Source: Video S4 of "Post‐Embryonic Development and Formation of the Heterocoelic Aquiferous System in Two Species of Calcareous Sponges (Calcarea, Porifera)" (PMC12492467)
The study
The authors collect free-swimming amphiblastula larvae released by wild adults of Sycettusa hastifera and Paraleucilla magna, let them settle in dishes, and follow metamorphosis and juvenile development by live microscopy and in fixed specimens.

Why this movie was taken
It is part of the live description of P. magna after metamorphosis. It is a single-panel, greyscale, transmitted-light time-lapse of part of one unlabelled post-metamorphic larva, with open substrate at the right. No fluorescent marker or experimental treatment is described. The paper used phase contrast and differential interference contrast (DIC) for time-lapse; which was used here is not stated. The printed clock runs from 00:00:00 to 16:37:30, read as hours:minutes:seconds. Frame interval, scale, and time since settlement at the first frame are not stated.

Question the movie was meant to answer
How do the cells and the margin of the young sponge move and change in appearance over this period, and does anything new appear inside it or near its edge?

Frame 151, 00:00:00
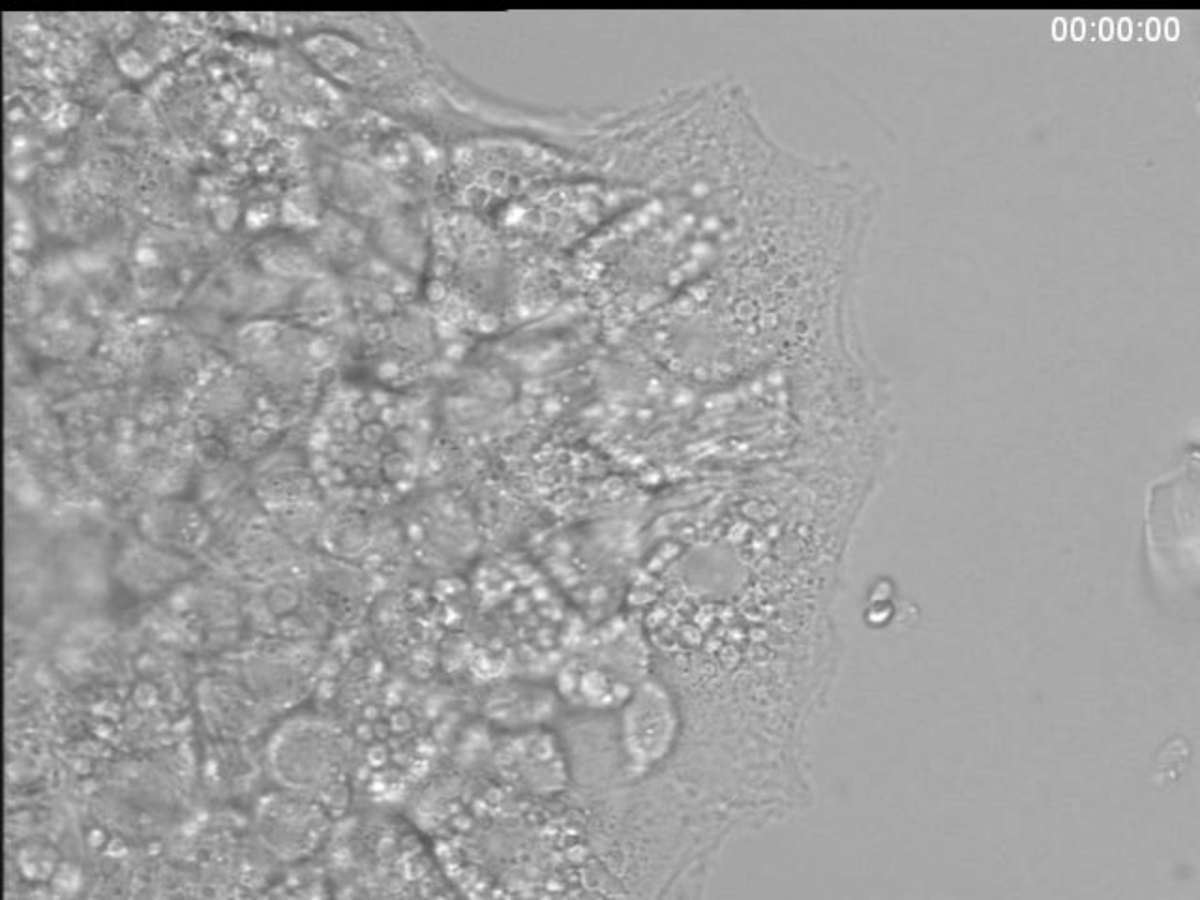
This is the edge of a young *Paraleucilla magna* about two hours after settlement, by the movie's opening title card, with no spicule, choanocyte chamber or osculum in this view. In calcareous sponges generally, the larva's flagellated cells move inside at settlement and largely supply the future choanocytes, while its large granular posterior cells contribute to the outer covering, the pinacoderm. Sclerocytes later secrete calcite spicules, and cavities open within the cell mass to become the aquiferous system. With no label, cells must be identified by shape, inclusions and position.

The margin is already attached and spread: a finely granular lamella covers the substrate beyond vesicle-rich cells. In the authors' companion movie of the first minutes after settlement, granular cells themselves spread on the substrate, so this fringe is probably their thin cytoplasm on its way to becoming pinacoderm. Its edge curves inward between pointed corners, as expected of a sheet under tension between adhesion sites. One marginal cell keeps a clear, round area, probably its nucleus, ringed by refractile vesicles that are plausibly yolk or other reserves from the larva. Behind this fringe the body thickens into crowded, overlapping cells, many packed with similar inclusions. A smooth oval cell lies beside a clear patch close to the fringe; whether that patch is a gap or thin cytoplasm is uncertain.

The coming hours will test whether the margin advances or retracts, whether inner cells migrate, and whether spicules or cavities appear.

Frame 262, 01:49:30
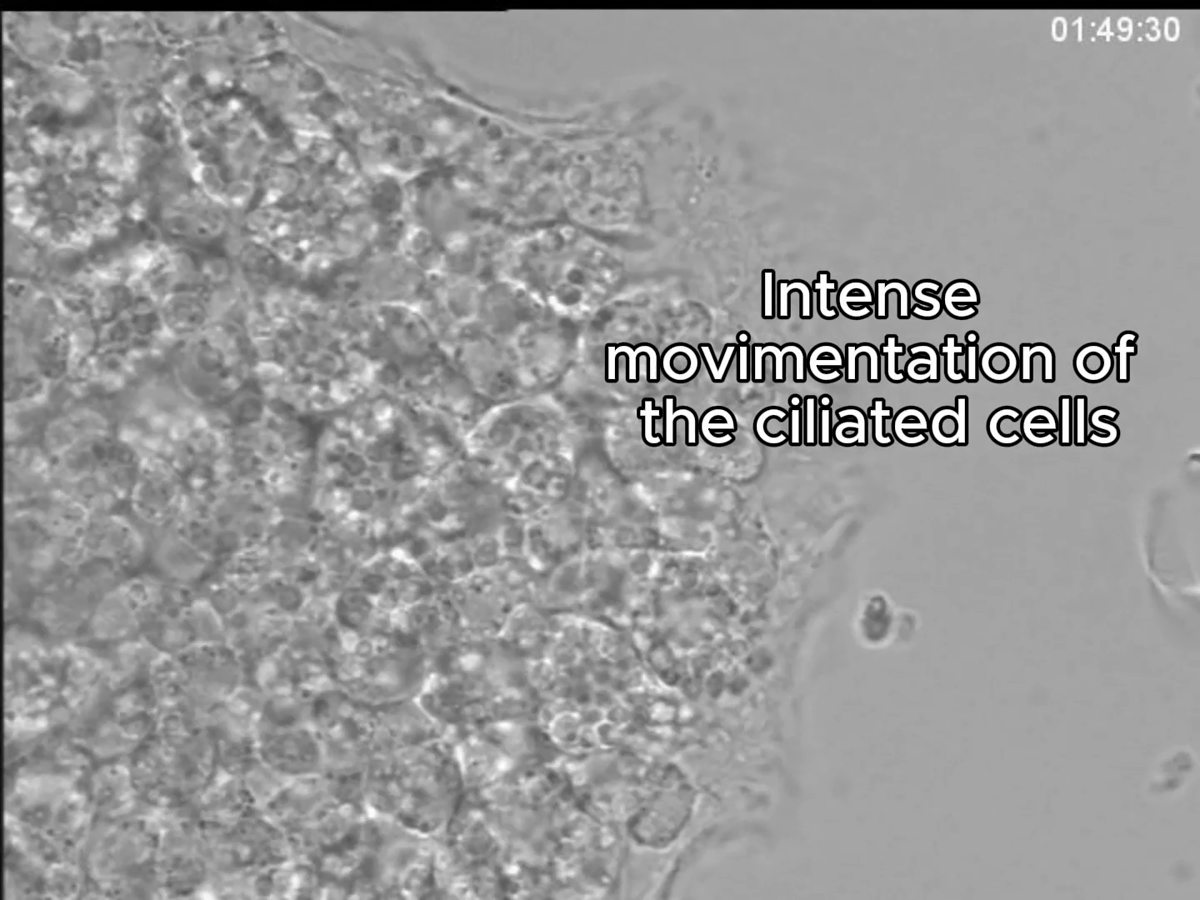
The cell mass is reorganising vigorously behind a margin that holds on for most of the interval. The large vesicle-filled cells round up, change neighbours and press outward into the thin fringe, and smaller, smoother cells shift among them. The authors' caption attributes the intense movement to ciliated cells. The smooth cells are plausible candidates, but no cilia are resolved, and actin-driven crawling probably moves cells packed this tightly.

The marginal cell with the vesicle ring contracts from a spread shape to a compact one, so at least some edge cells are not permanently flattened pinacocytes. The clear patch beside the oval cell is occupied within about 20 minutes, so it was no lasting cavity.

Only near the end does the upper fringe appear to draw back, while a corner farther down stays extended. Local loss of adhesion under tension would explain this, though a focus change may exaggerate it. No definite spicule or choanocyte chamber has appeared.

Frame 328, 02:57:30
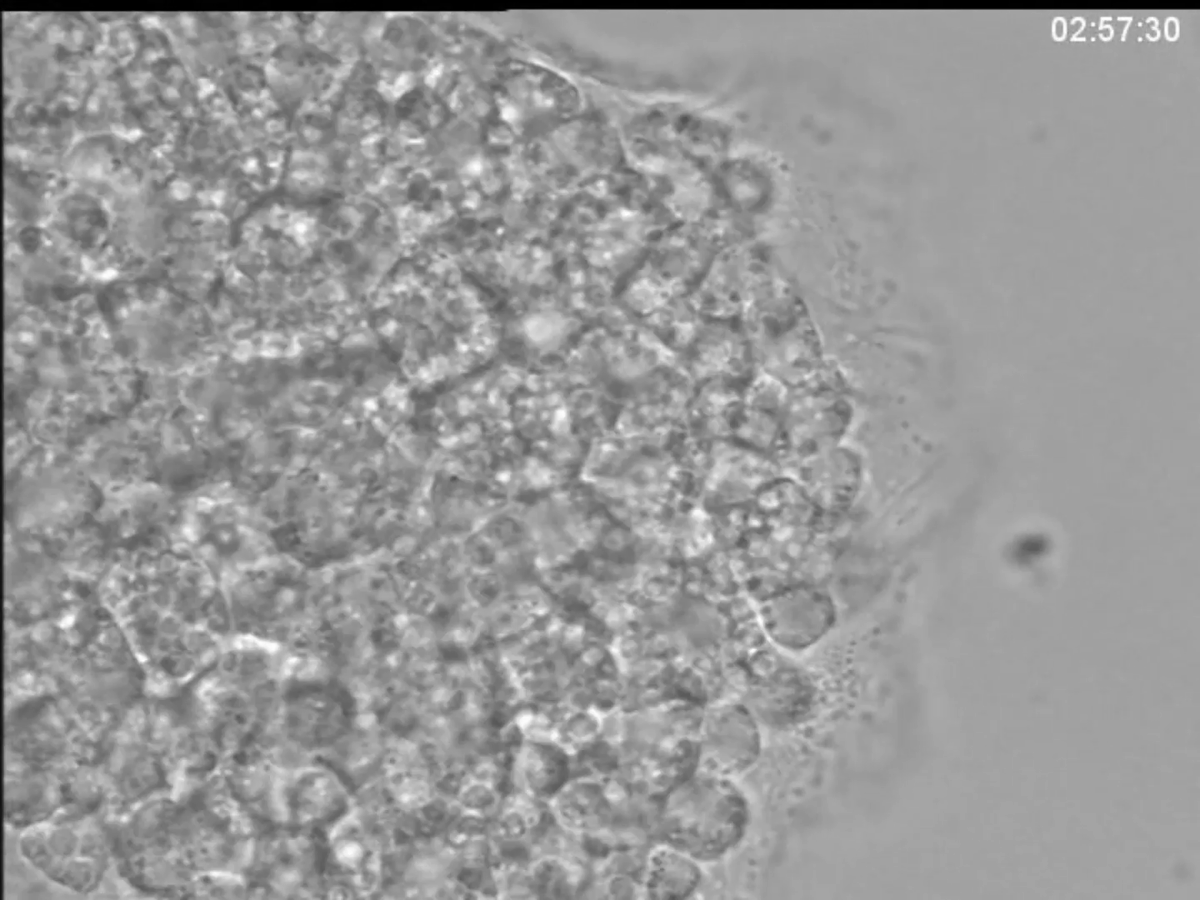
The cell mass keeps reshuffling while its thin skirt stays attached, so this is rearrangement rather than outward spreading. Between about 02:13 and 02:33, vesicle-filled and smoother cells press up to the base of the lamella and bulge separately, giving the thick body a scalloped rim. By 02:57 compact, rounded cells line much of that rim. They are probably tense at the cortex and only loosely joined, so they can still change places; a sealed epithelium would look smoother.

The view is moved at about 02:48, briefly showing another settled body nearby, so the sideways jump of sponge and debris is not advance. When the substrate is sharp again at 02:49, a broad lamella is still spread along the upper fringe, with fine streaks toward its edge that could be actin bundles or retraction fibres. The earlier withdrawal there was therefore probably a focus effect. Focus then rises off the substrate again, so part of the rounder look of the rim may reflect a higher level of the body.

A free needle with a dark central body drifts past the margin between about 02:40 and 02:48; its movement makes it a pennate diatom rather than a spicule.

Inside, narrow clefts open around large granular cells and close within tens of minutes, as expected when neighbours slide past one another. A longer dark band at the end is not yet a convincing cavity. No spicule or chamber is evident.

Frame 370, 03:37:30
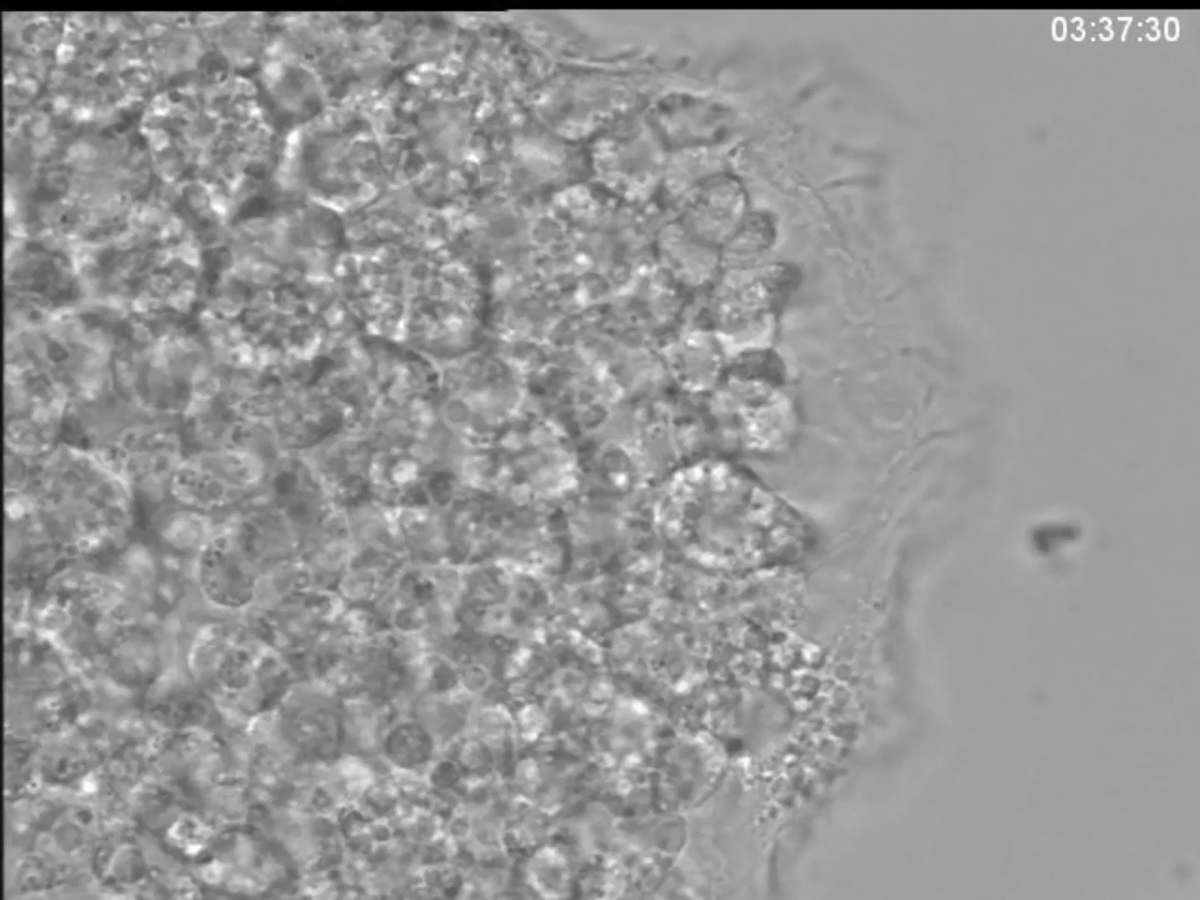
The thick cell mass and its thin skirt are now behaving separately: the lamella keeps its hold on the substrate while the cells behind it push out and draw back. From about 03:09 to 03:31 small, smooth, rounded cells protrude from the rim over the lamella, singly or in pairs. By 03:37 no cell projects so far, and the middle of the rim has withdrawn, exposing a wider band of lamella. Its outer edge moves little relative to the substrate debris, so the widening comes mainly from cell retreat. Such excursions suggest weak cell-cell adhesion and cortical contractility, though blebbing could contribute.

Lower along the margin, a vesicle-filled region spreads between 03:25 and 03:37, its inclusions fanning out into the fringe. This probably reflects a granular cell flattening, the reverse of the earlier marginal contraction, and suggests that such cells can join the covering reversibly. Inside, neighbours keep shuffling, with no definite spicule, chamber or lasting cavity.

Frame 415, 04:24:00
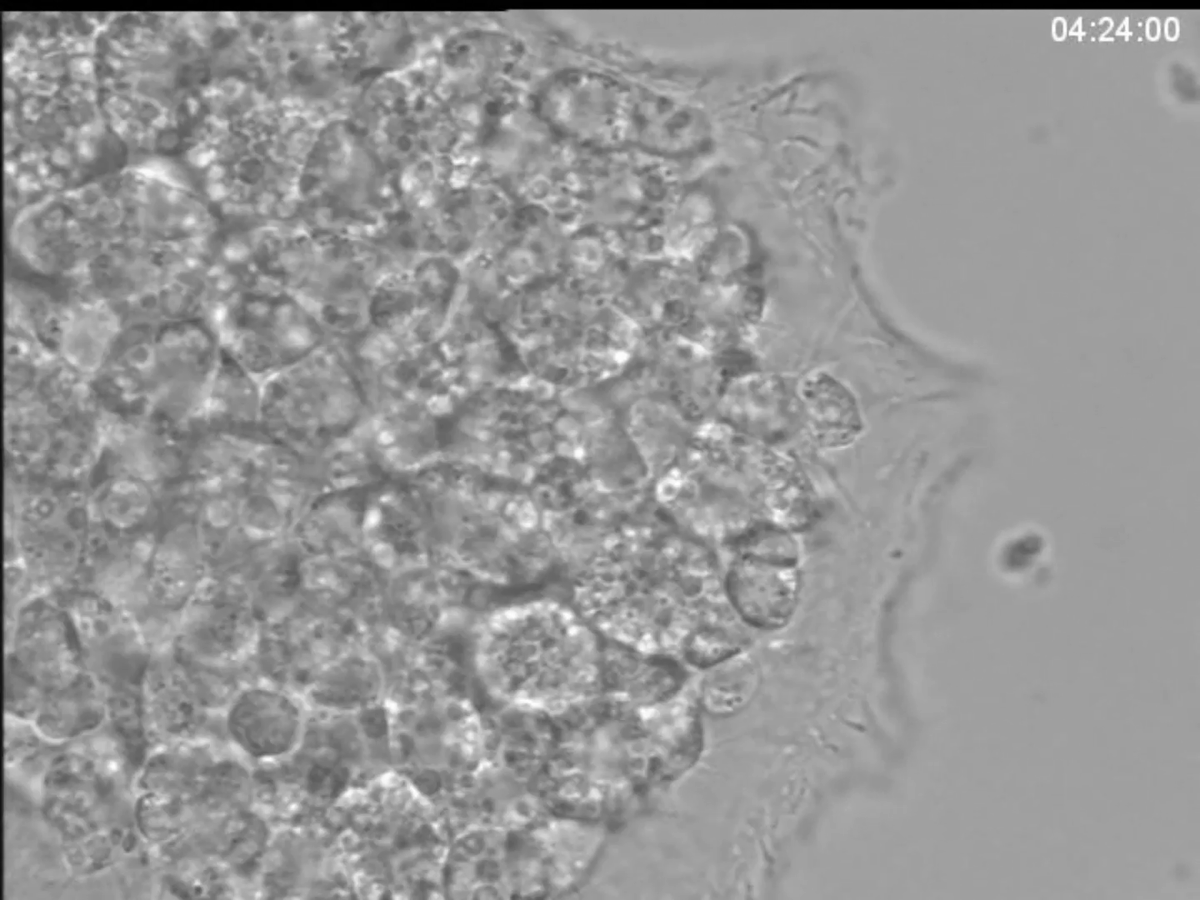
The granular cells do not commit to the thin covering in this interval. The vesicle-filled region that had fanned into the lower fringe gathers into a compact cluster by 03:54, and by 04:01 only a few inclusions remain at the rim. This supports reversible spreading, but weakens the idea that the cell had stably joined the pinacoderm. By 04:24 the lower cell mass has withdrawn, uncovering a broad strip of lamella.

Higher up, a small spindle-shaped cell projects over the lamella at 04:09, and a rounded one sits there at 04:24. It may be the same cell, crawling and then contracting.

The lamella keeps its central corner while the edge above it becomes more sharply concave, as expected if contractile tension pulls between firm adhesions. The debris turns and shifts while this corner stays put, so my earlier use of it as a substrate landmark was unsafe.

Deeper cells look more clearly outlined at the end, perhaps through focus, but still exchange positions, with no definite spicule or chamber.

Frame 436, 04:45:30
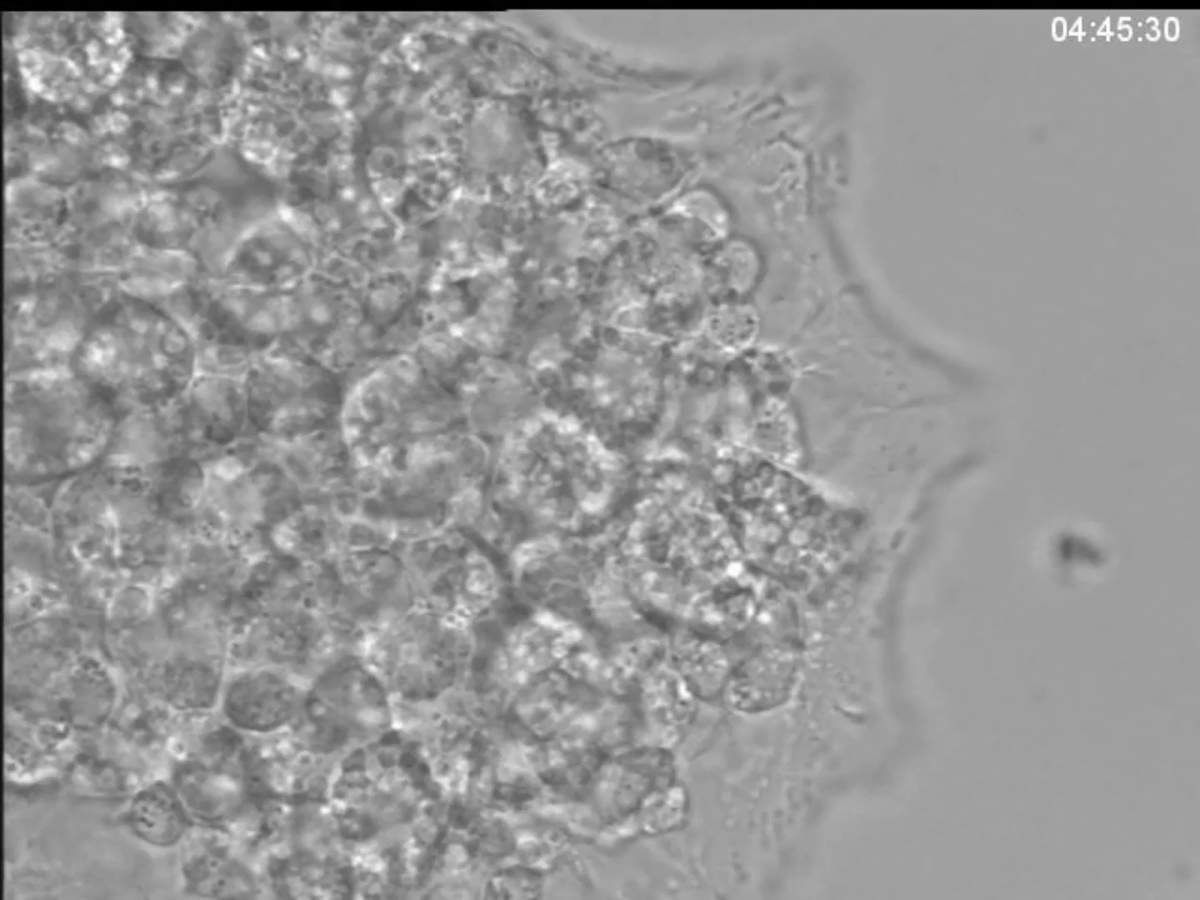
Individual cells can leave the crowded body and travel over the lamella, which supports active crawling and weak cell-cell attachment rather than blebbing alone. The small rounded cell over the upper lamella flattens against the rim by 04:27. Lower down, a pointed cell separates from the rim at 04:30; what appears to be the same cell sits rounded and isolated on the lamella at 04:33, and by 04:45 no isolated cell remains there, probably because it has rejoined the mass.

Between 04:33 and 04:45, vesicle-filled cells push out from the middle of the rim, and one ends as a wedge pointing into the lamella. It has probably gained a new hold there, though earlier spreading of this kind reversed. The lamella's central corner stays fixed, so the sheet itself has not advanced.

Inside, one smooth round cell barely moves while its neighbours deform and change places, so motility differs between cells; perhaps it is anchored or simply quiescent. No definite spicule or chamber appears.

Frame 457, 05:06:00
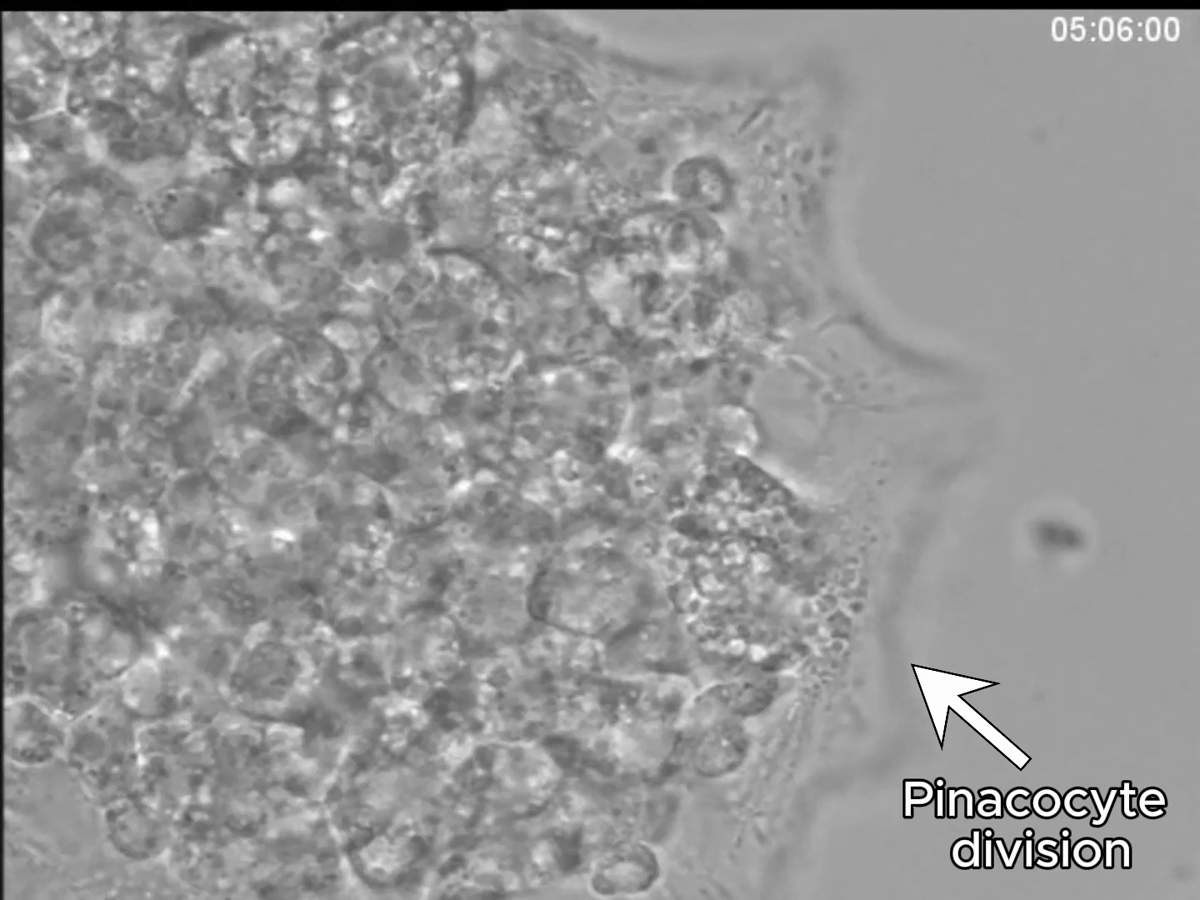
The authors mark a pinacocyte division at this stretch of margin from 04:55, beside the vesicle-filled wedge that pushed into the lamella earlier. If the wedge is the labelled cell, its reserve-laden cytoplasm belongs to a covering cell, so my contrast between granular cells and pinacocytes was too sharp. I cannot confirm cytokinesis: two granular bodies already lay side by side at 04:45, and I see no chromosomes or clear cleavage furrow. At 04:57 the inner one is a sharply outlined oval; by 05:01 the boundary between them is hard to trace, and by 05:06 inclusions fan toward the lamella. Rounding and respreading would suit division, but so would two neighbours overlapping and flattening.

The wedge's straight upper edge persists for 20 minutes, supporting a firm hold there. Just above it, by 05:06, other cells have withdrawn, baring lamella whose central corner stays attached, while a small round cell sits separately over the upper lamella. Deeper cells keep exchanging places, with no definite spicule or chamber.

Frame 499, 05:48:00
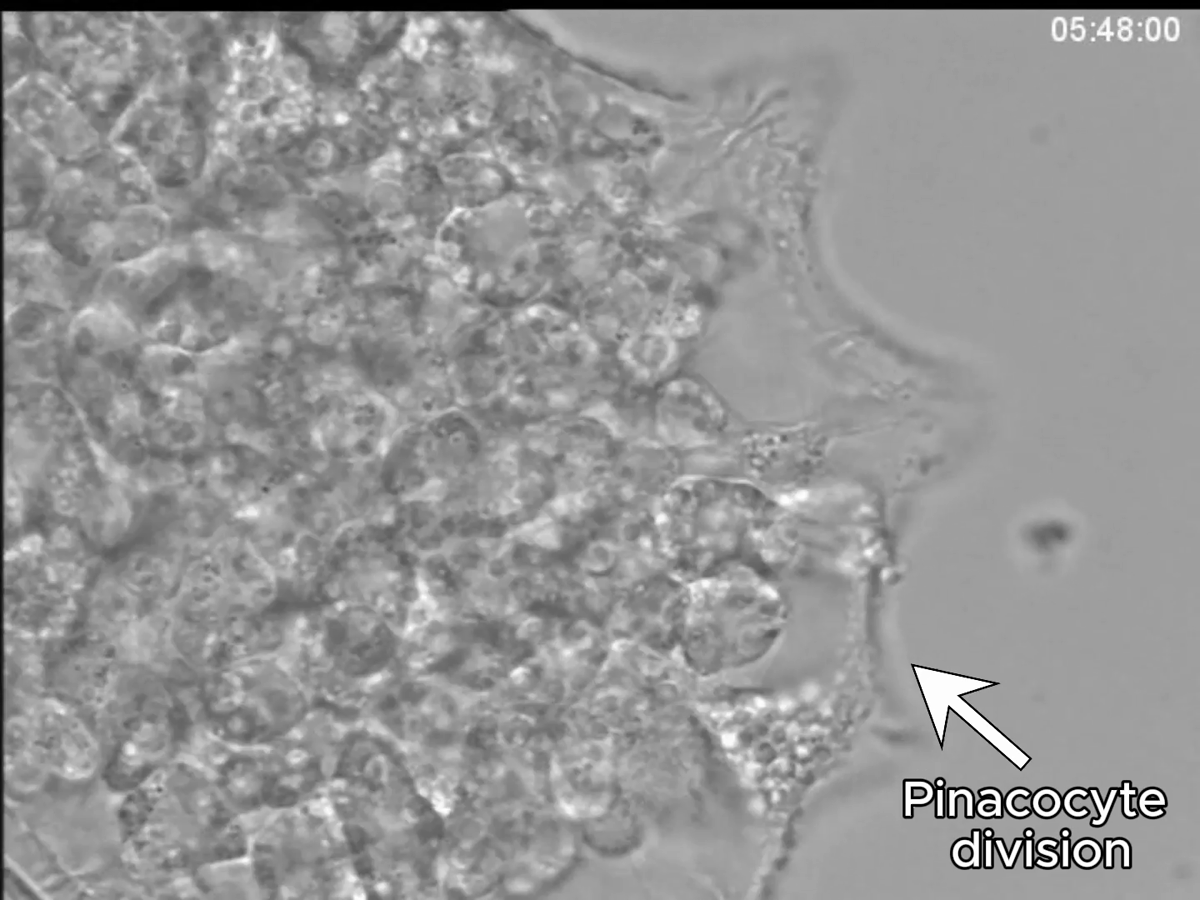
One granular cell stretched along the margin pinches into two, giving the authors' pinacocyte division clear support and placing its visible cleavage near 05:32, well after their label appears. By 05:13 the cell is a thin strip along the edge, its inclusions gathering toward the two ends around a clearer middle; the straight bright boundary behind it separates two inner cells. The strip bulges by 05:30, a notch enters from its outer side at 05:32, a narrow waist joins two lobes at 05:34, and by 05:36–05:42 the lobes stand apart with a thin marginal strand between them. A single continuous outline before the notch makes cytokinesis likelier than two neighbours separating, although chromosomes are not visible. In many crawling cells, daughters pull apart by traction on the substrate, and that probably helps here.

The lobes share the reserves unequally: at 05:36–05:48 vesicles cover roughly two to two-and-a-half times more area in the lower, which ends as a dense triangular cluster, than in the thinner upper. Both still reach the margin at 05:48. As they part, the two inner cells behind them stand rounded beside a clear area, either very thin lamella or an opening in it. The central corner holds; deeper cells keep rearranging, with no definite spicule or chamber.

